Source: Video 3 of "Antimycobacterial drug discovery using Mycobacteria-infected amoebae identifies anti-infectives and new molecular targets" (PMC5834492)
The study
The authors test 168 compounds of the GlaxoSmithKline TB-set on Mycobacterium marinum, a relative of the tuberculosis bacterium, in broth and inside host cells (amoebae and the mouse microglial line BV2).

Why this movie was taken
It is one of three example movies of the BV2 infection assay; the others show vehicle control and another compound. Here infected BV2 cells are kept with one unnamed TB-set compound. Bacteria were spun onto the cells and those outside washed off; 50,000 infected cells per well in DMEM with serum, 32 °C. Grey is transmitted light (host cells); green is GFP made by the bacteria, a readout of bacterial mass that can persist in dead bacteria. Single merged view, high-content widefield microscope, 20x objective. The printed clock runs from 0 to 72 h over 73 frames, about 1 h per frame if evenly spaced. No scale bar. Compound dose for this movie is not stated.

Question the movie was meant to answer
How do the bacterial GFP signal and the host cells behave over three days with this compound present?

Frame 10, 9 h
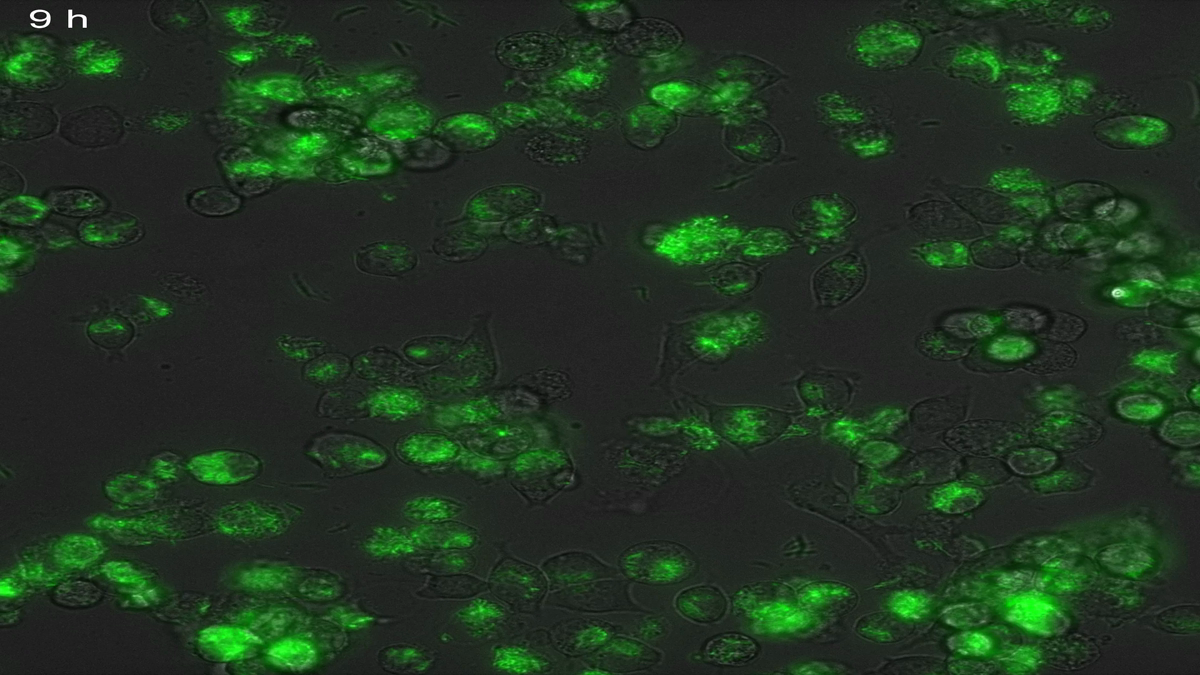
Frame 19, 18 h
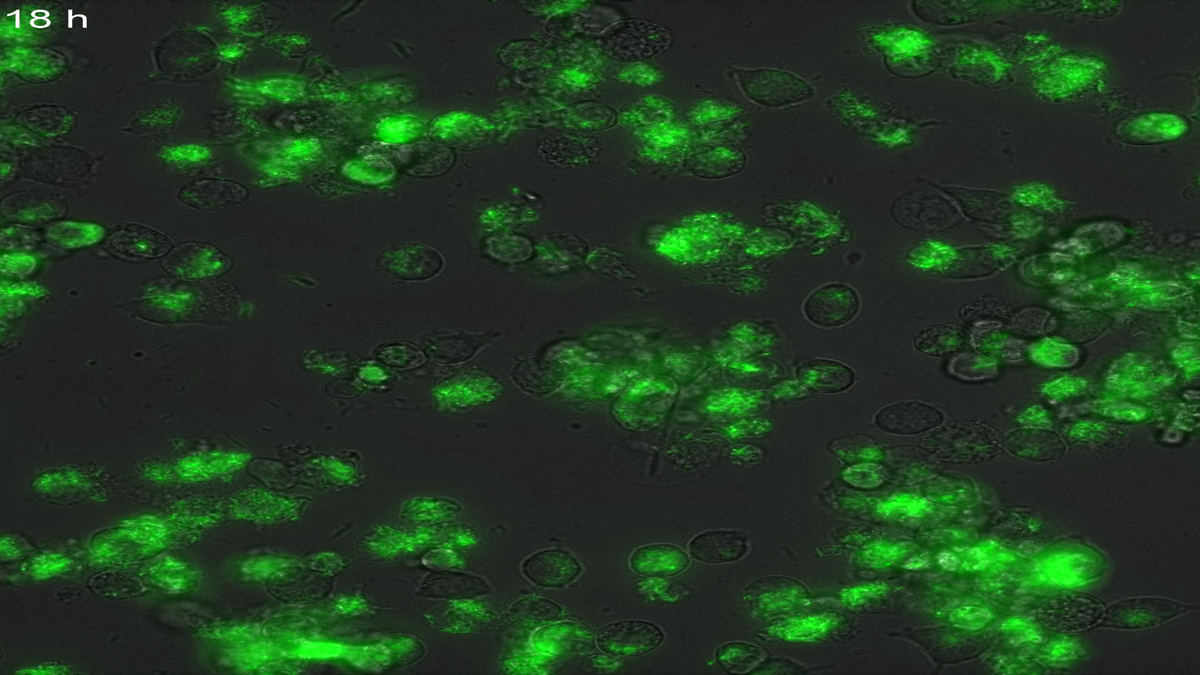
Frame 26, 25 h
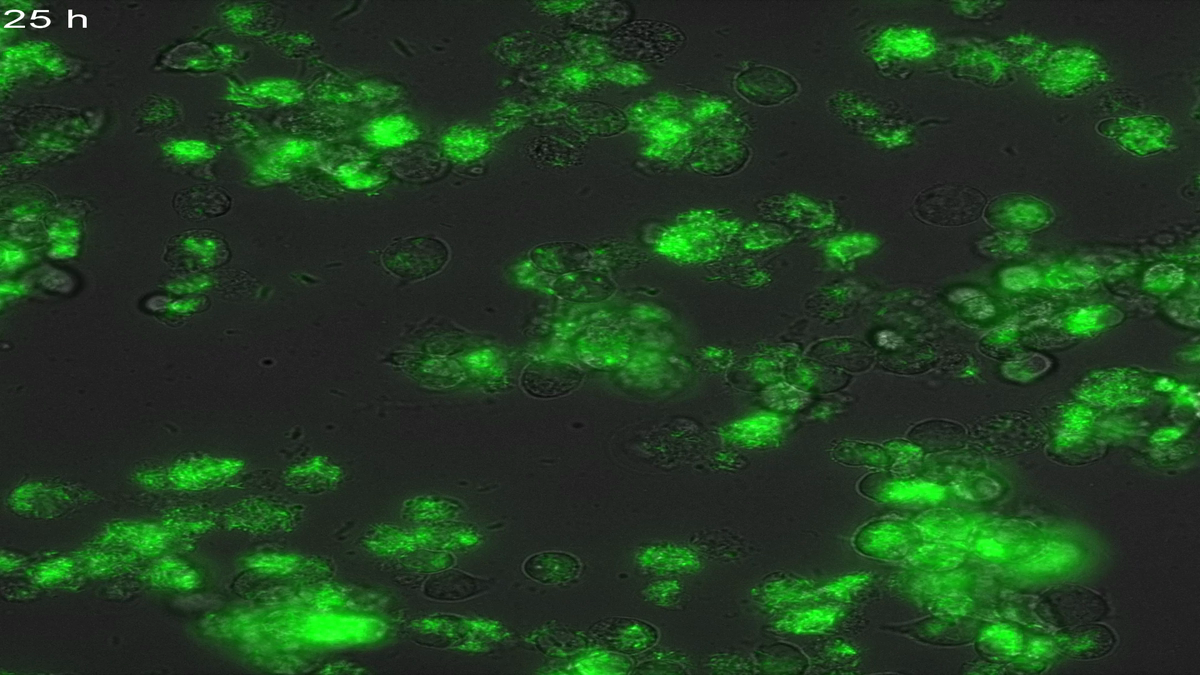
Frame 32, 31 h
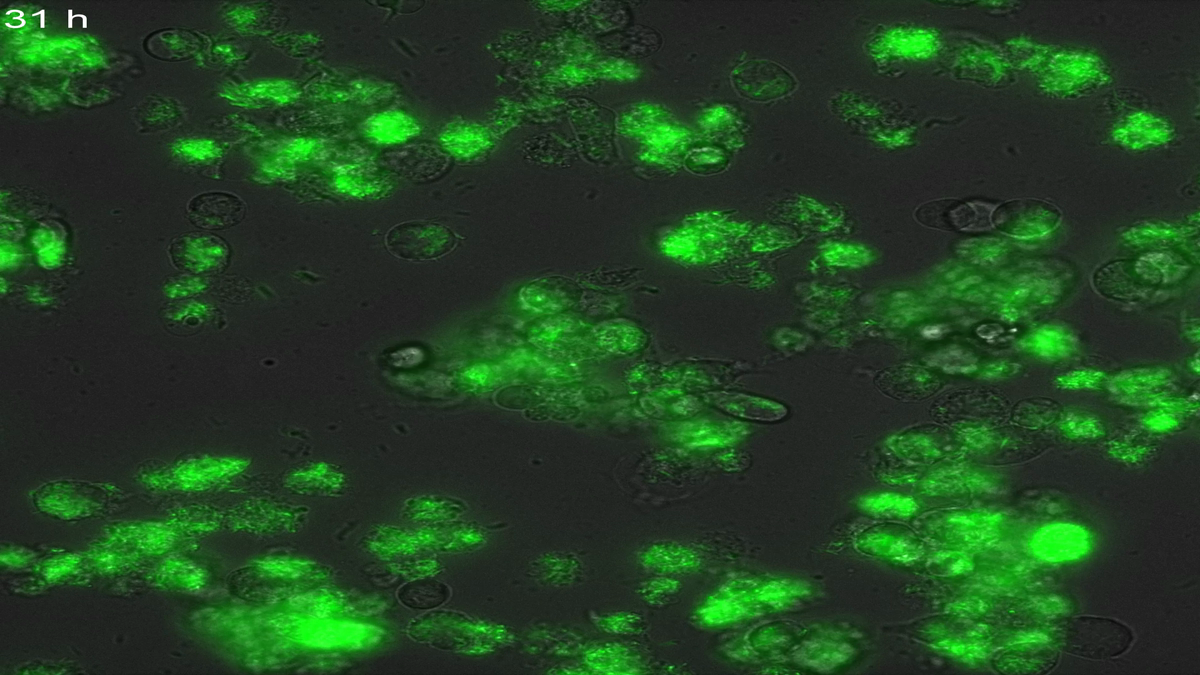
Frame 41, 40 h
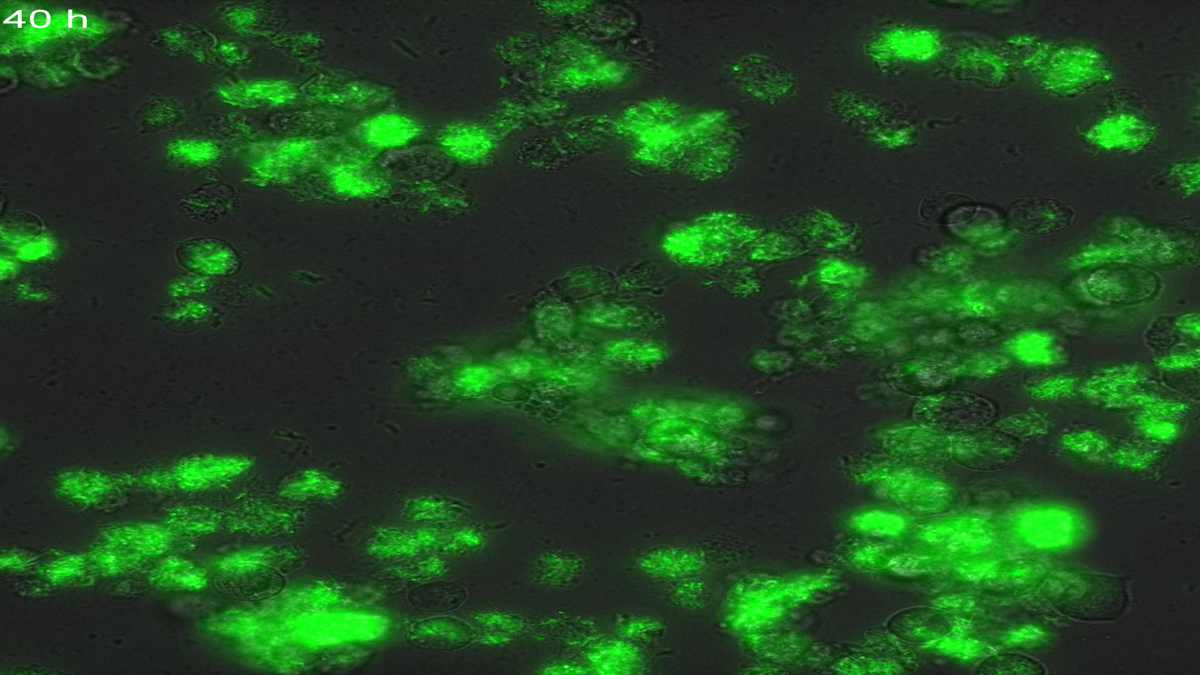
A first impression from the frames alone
Bacterial clumps keep accumulating GFP in place for up to three days after their host ruptures. Seen: the central mass loses its host border by about 1 h, then stays put, thickens and brightens to 72 h. The infected cell at left that ruptures at about 41 h does the same. Known: M. tuberculosis can grow as clumps in dead human macrophages (PMC5319838, cited in the notes). Inference: BV2 remains may support M. marinum growth, so host death may not end the productive phase. Continued GFP synthesis without division, or slow clump settling, could look similar.

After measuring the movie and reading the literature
Bacterial clumps keep brightening after host cells burst
When infected mouse microglial cells burst, the clumps of green bacteria left behind stay in place and most go on getting brighter for at least another day, with or without the compound, but they scarcely spread, so the movie cannot tell whether the bacteria multiply or only gain green protein.

No test available here can show that the bacteria divide or live: that needs a death dye, colony counts, a division reporter or z-stacks.

The observation itself holds. In the centre of the field a rounded infected cell has a border in frame 1 and none from frame 2, and the bacterial bed it joins stays put. At the left, a second cell breaks between frames 42 and 43. Both beds go on brightening, x1.74 from frame 7 to 73 and x1.6 from frame 43 to 73. The central trace flattens after about frame 55, partly because the display clips it.

The behaviour is general. From frame 44 to 73, 33 of 33 isolated, unclipped, stationary clumps brighten by more than 10%, median x1.33. It is not due to this compound: in the vehicle movie 60 of 68 do so, median x1.30, and 8 are flat. The anti-infective movie has no stationary clumps to test. A cruder count on fixed tiles gave about four in five rising. Steady bare plastic excludes an offset; a shared gain change of about 10% cannot be excluded, but differing rises and flat clumps argue against it as the cause.

The cause is not settled. The area clumps occupy in transmitted light, which does not depend on GFP, does not grow (median ratio 1.01 here, 1.00 in vehicle) and does not track brightening. Two rod-like objects on plastic, outside intact hosts, also about double their green, one of them barely lengthening. Host remains therefore need not be the food, nor division the cause. But widefield images cannot show a clump thickening upward. Rupture left the slope unchanged at the left, but in the vehicle cell that burst near frame 12 it fell from 7,439 to 5,400 and then 2,276 units per frame. I put live bacteria with some confined growth at 50%, GFP build-up without division at 40%, and optical or gain effects at 10%.

The source paper sums green over whole fields and follows no clump. Its model says killing the host costs bacteria their niche and limits fluorescence; a slower, continuing rise fits that. Its fluorescence calibration is for dilutions and broth. Whether amikacin was present is unclear, and Fig. S7 could not be displayed.

Growth as clumps in dead macrophages is published for M. tuberculosis, in 90 of 92 dead cells with a death dye and colony counts, and in a second study. This is a weaker case in another cell line.

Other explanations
(1) GFP build-up per bacterium without division, about 40%. For: flat footprint across 33 and 68 clumps; two rod-like objects gain GFP about x2 from frame 29 to 71, one barely lengthening (25 to 29 px), the other lengthening noisily (33 to 54 px). Against: only 2 rods, one beside debris, and their identity as bacteria is inferred; thickening in z is invisible; the paper links fluorescence to bacterial mass, though in dilution and broth cultures. (2) Settling, flattening, focus or less light loss through vanishing host material, about 6%: plausible close to rupture, unlikely for a steady rise over 30 h in so many separate clumps. (3) Shared lamp or display gain, about 3% as the main cause: no clump falls below x0.9, so a gain of about 10% is not excluded; against it are the wide spread (1.15-1.49), 8 of 68 flat clumps in vehicle, and no rise in Video 2 on the same system. (4) GFP brightening on leaving an acid compartment, about 1%: expected as a quick step, not a slow rise (inference). (5) Effect of this compound: rejected, vehicle does the same.

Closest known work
Nearest, opened: PMC5319838 (passages). M. tuberculosis in human macrophages grows as a clump tied to the dead cell; 90 of 92 dead cells showed positive growth, median doubling 24.7 h against 36.1 h extracellular, with a death dye and CFU. Same: clump stays in place and fluorescence rises after host death. Different: species, BV2 host, no death dye or CFU, no acceleration at rupture in 2 of 2 aligned cells, footprint flat. PMC5350509 (passages opened): M. tuberculosis keeps replicating in PI-positive necrotic human macrophages, faster than in medium. PMC10878075 (passages opened): same laboratory, M. marinum in BV2, cycle about 48 h; the passages seen do not treat growth after rupture. Openings only, not opened: PMC6736209 and PMC4509513, necrosis releases mycobacteria into a growth-permissive extracellular space in zebrafish; PMC3909256, parent amoeba assay. Left as new: only the case of M. marinum in BV2, and the flat footprint.

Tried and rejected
An unchanged accumulation rate across rupture as a general claim: 1 of 2 aligned cells, dropped. Doubling times: not used, traces are linear or clipped. Early left-cell trace before about frame 20: bacteria were moving into the box. Fixed tiles before frame 31: 13 and 5 stationary tiles, too few. Vehicle rod-like object: its green lies in glare from a neighbour. Vehicle burst mass, unsaturated pixels only: flat, but excludes the clipped core. First object segmentation: 1 of 8 stationary, merged clumps, replaced. Compound-specific effect, frame repeats and background offset: rejected.

